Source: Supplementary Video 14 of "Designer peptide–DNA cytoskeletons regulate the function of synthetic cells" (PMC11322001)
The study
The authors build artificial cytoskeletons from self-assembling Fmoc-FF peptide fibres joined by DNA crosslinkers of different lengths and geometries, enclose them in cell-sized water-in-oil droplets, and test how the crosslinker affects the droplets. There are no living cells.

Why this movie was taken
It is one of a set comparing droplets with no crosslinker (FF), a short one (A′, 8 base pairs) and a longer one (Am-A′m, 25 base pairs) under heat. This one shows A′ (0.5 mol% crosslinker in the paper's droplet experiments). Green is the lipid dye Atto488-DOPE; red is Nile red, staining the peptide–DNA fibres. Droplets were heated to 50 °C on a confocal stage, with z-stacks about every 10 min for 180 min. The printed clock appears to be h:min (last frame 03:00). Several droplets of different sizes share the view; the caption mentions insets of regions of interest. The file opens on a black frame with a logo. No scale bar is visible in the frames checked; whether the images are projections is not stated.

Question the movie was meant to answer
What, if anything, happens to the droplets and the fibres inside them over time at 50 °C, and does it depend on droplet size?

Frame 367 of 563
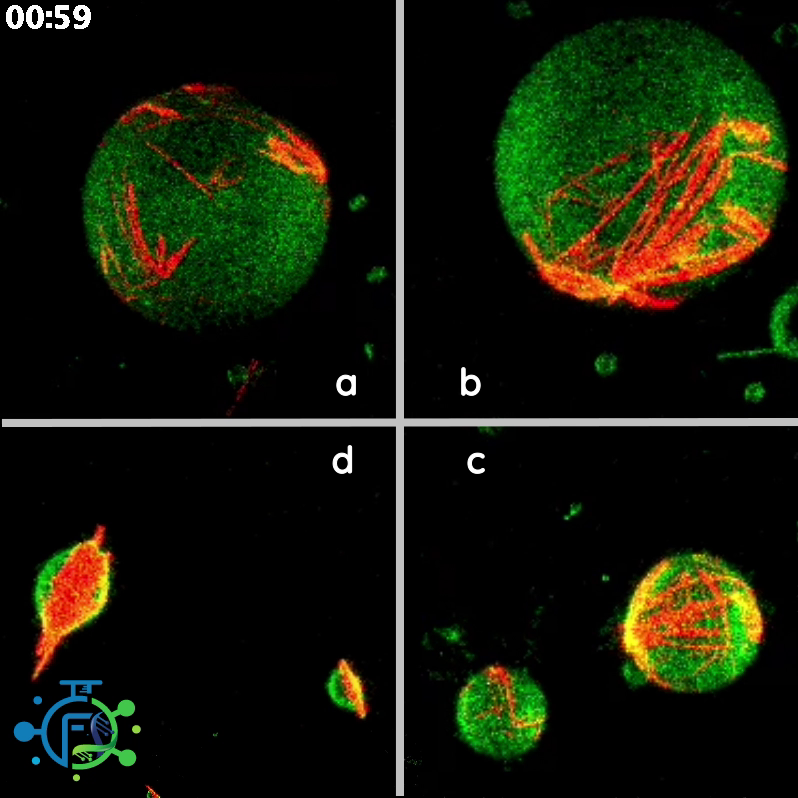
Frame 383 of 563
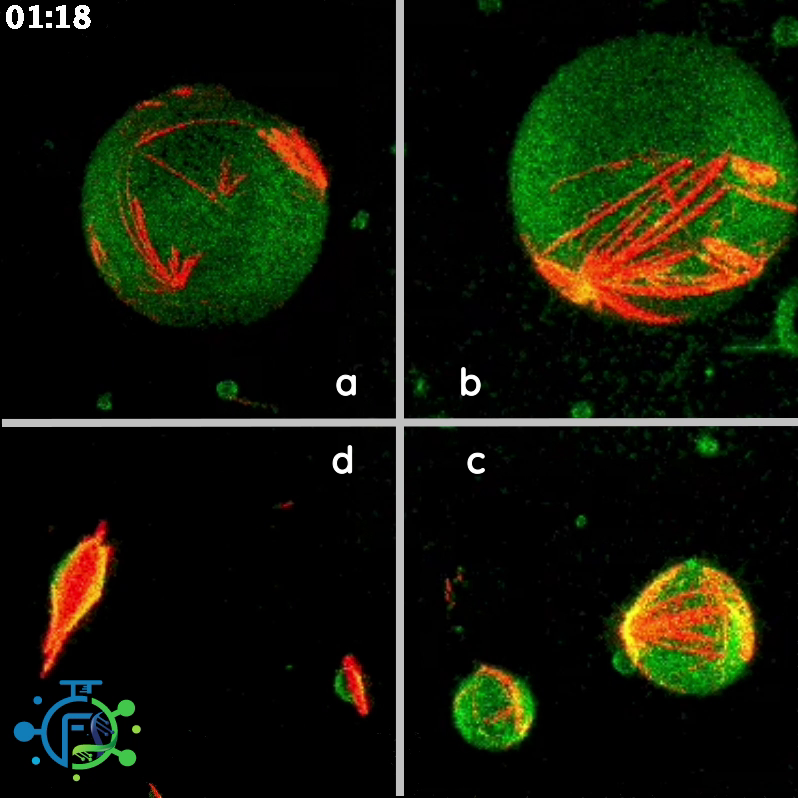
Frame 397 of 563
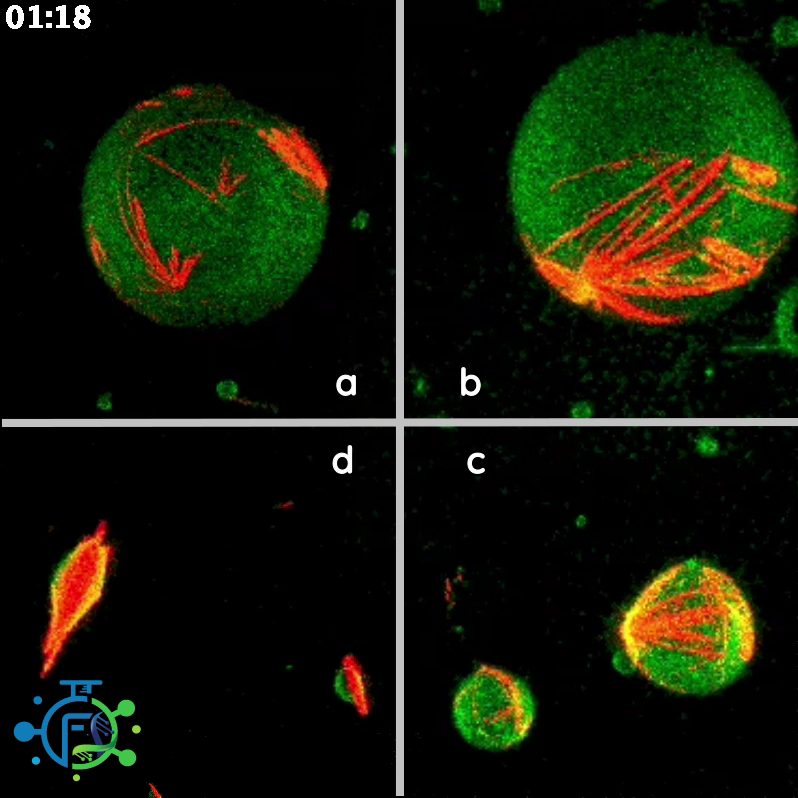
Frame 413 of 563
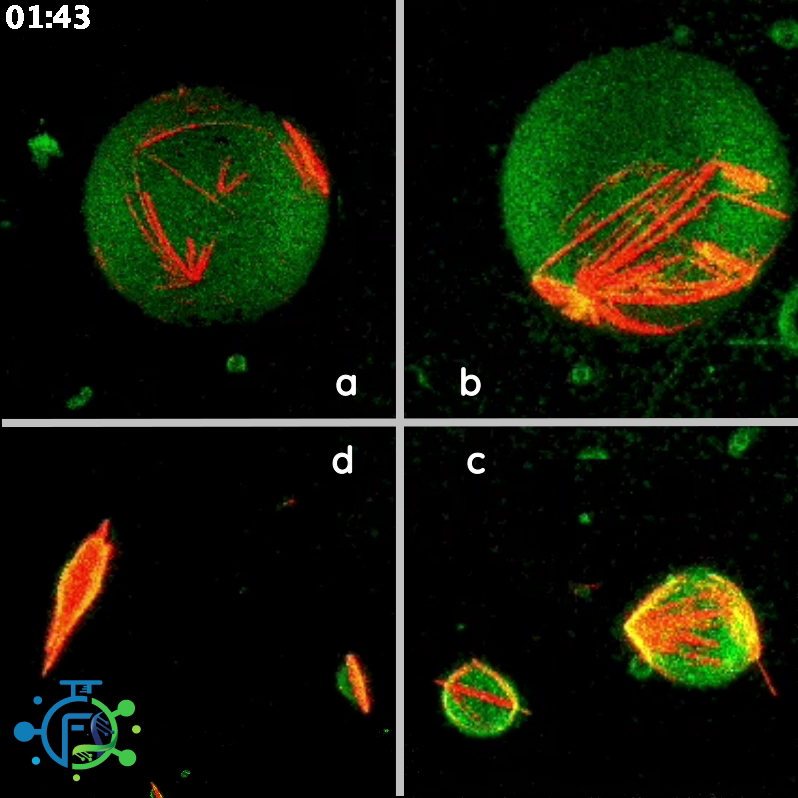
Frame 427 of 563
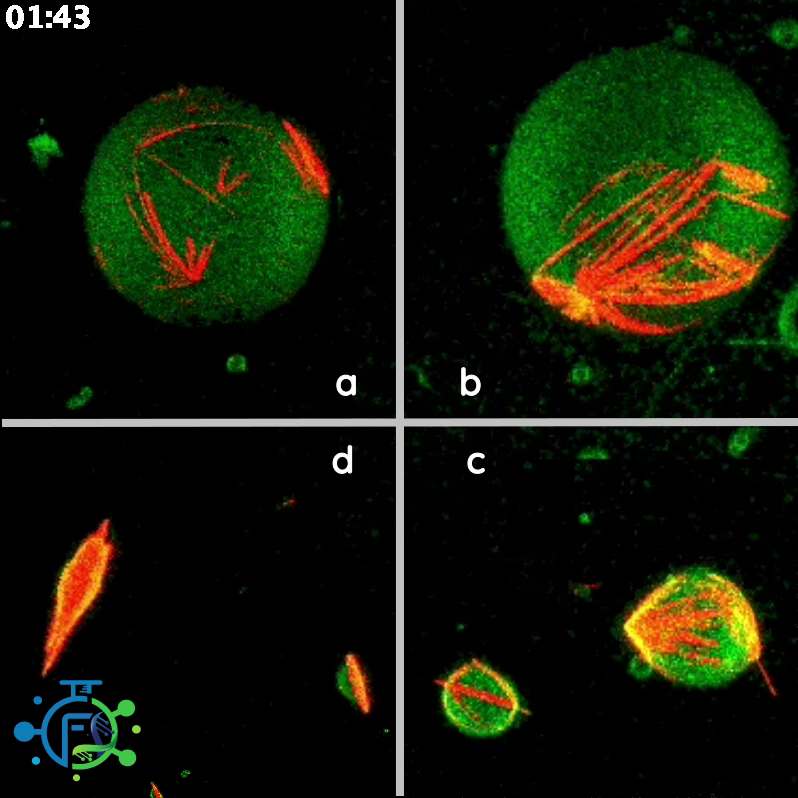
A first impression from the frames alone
Possible snap-through of a bent bundle into a rod piercing both sides. Seen: kinked or bent fibres are present from 00:27 to 01:08, a curved rim bundle at 01:18 and a flattened, cornered side at 01:34. By 01:43 one stack shows a straight rod crossing the droplet with both tips outside. Established: an elastic rod longer than its container stores bending energy and can escape once confinement or its bend becomes unstable. Inference: shrinkage may have raised the bending load until the bundle straightened and broke through. A separate bundle turning into view, or a fibre landing from the oil, remains possible because Nile red still lines the rim afterwards.

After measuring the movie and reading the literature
Bent bundle, then straight rod, pierces shrinking droplet
In one heated, shrinking droplet about 8 micrometres wide, a kinked fibre bundle is followed by a straight rod poking out of both sides, but whether they are the same fibre is not proven and a sudden snap is not shown.

The tests that would settle this, three-dimensional contour length and images seconds apart, cannot be run: the movie gives projections 9 to 16 minutes apart. The claim rests on one event in one droplet.

A peptide fibre bundle shut in a droplet narrower than itself must bend, deform the droplet or poke out. The first reader saw a kinked bundle in the smaller c droplet replaced by a straight rod with both tips in the oil, and proposed a snap-through. The sighting is right. The snap is not shown.

The interval holds only three pictures, at 01:18, 01:34 and 01:43. The main bundle is sharply kinked from 00:38 to 01:08, an arc with a hooked end at 01:18, and nearly straight, with a 10 degree bend, at 01:34, when its ends push the outline into corners. Clear double piercing comes one stack later. Visible straightening therefore preceded the piercing.

The rod then keeps a length of 100 to 104 pixels, roughly 9.6 micrometres, in nine of nine measurements, while the droplet's equivalent diameter ends at 54 pixels, from 100 at 00:38. Rod length over diameter rises from about 1.04 to 1.27 by 01:43. A stiff rod outlasting a shrinking container is well supported; that bending energy drove it out is inferred.

Several measurements go against identity of bundle and rod. Earlier traces scatter from 85 to 110 pixels. A rim arc and corner survive with 43 to 59 per cent of the old bundle's red per unit length, and red in this droplet alone rises 18 per cent at 01:43 before falling back. The rod's angle later changes by 33 degrees. In the small d droplet a long bundle comes into sight within one interval with no bent bundle before it. A hidden or splayed strand turning into view is therefore almost as likely as unbending. The visible inner arm is a poor candidate, being too short and too dim.

The sequence occurs in one of four small droplets followed here and in none of three other heating movies. Protruding fibres are seen in the small FF droplet, and not in sampled frames of Am-A'm, a weak negative.

The paper reports that small A' droplets deform and protrude because of fibre curvature. Supplementary Fig. 42b shows this very droplet kinked at 15 and 47 min and pierced at 170 min, and Extended Data Fig. 4a shows an unheated A' droplet pierced at both ends. Fascin-actin bundles in small vesicles show the same end states (PMC7680900). Only the intermediate timing in one droplet is left as new.

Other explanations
1. A strand already present, hidden edge-on or overlapped in the rim bundle, turned into view (about 0.40). For: rim arc and corner persist; the rod's in-plane angle changes by 33° by 02:00; the small d droplet shows a bundle can come into sight in one interval, by turning or by arrival; no z data. Against the visible inner arm being that rod: projected length 29-38 px would need about 96 px of depth, more than the 87-px diameter, and it is dimmer (about 1080 against 1481) although foreshortening should brighten it. A hidden strand is not excluded.
2. True snap-through (about 0.08). For: sampling permits it. Against: most unbending is already visible at 01:34.
3. Fibre landing from the oil (about 0.05). For: red debris nearby; red 362k to 428k at 01:43 while a, b and big c change by -5, +2 and -2%. Against: no fibre of that length seen nearby; red falls to 381k and 352k in the next two stacks.
4. Display, splice or bleaching artefact (about 0.02). Against: rod kept in all later stacks; other droplets steady; few near-saturated pixels.

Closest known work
PMC11322001 (source, opened): same droplet before and after, A' droplet pierced at both ends (Extended Data Fig. 4a), and the bending-energy account; it does not describe the transition. PMC7680900 (opened, passages): fascin-actin bundles in 7-16 um vesicles lie straight at the midplane and protrude from both ends, while less rigid bundles buckle or kink round the periphery. Same two end states and size logic; differs in bilayer vesicles, different samples, no shrinkage. Left as new: only the intermediate timing in one droplet. Not opened: PMC13475500 (theory of filament loops in vesicles with continuous and discontinuous transitions) and PMC13039813 (actin rings and discs in deformable droplets).

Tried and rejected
Global red gain change at 01:43 (other droplets steady). Splice or repeated frames (stacks are simply held). Zoom confound (zoom ends by frame 325). Inner arm as the same straight rod seen end-on (depth, brightness). Small d droplet as a second bent-to-rod case: no bent bundle precedes its rod, so it does not count and instead favours reorientation or arrival (crop clips its top after 00:38, so its length is a minimum). Literature searches for snap-through and ring-to-rod change gave no direct match.

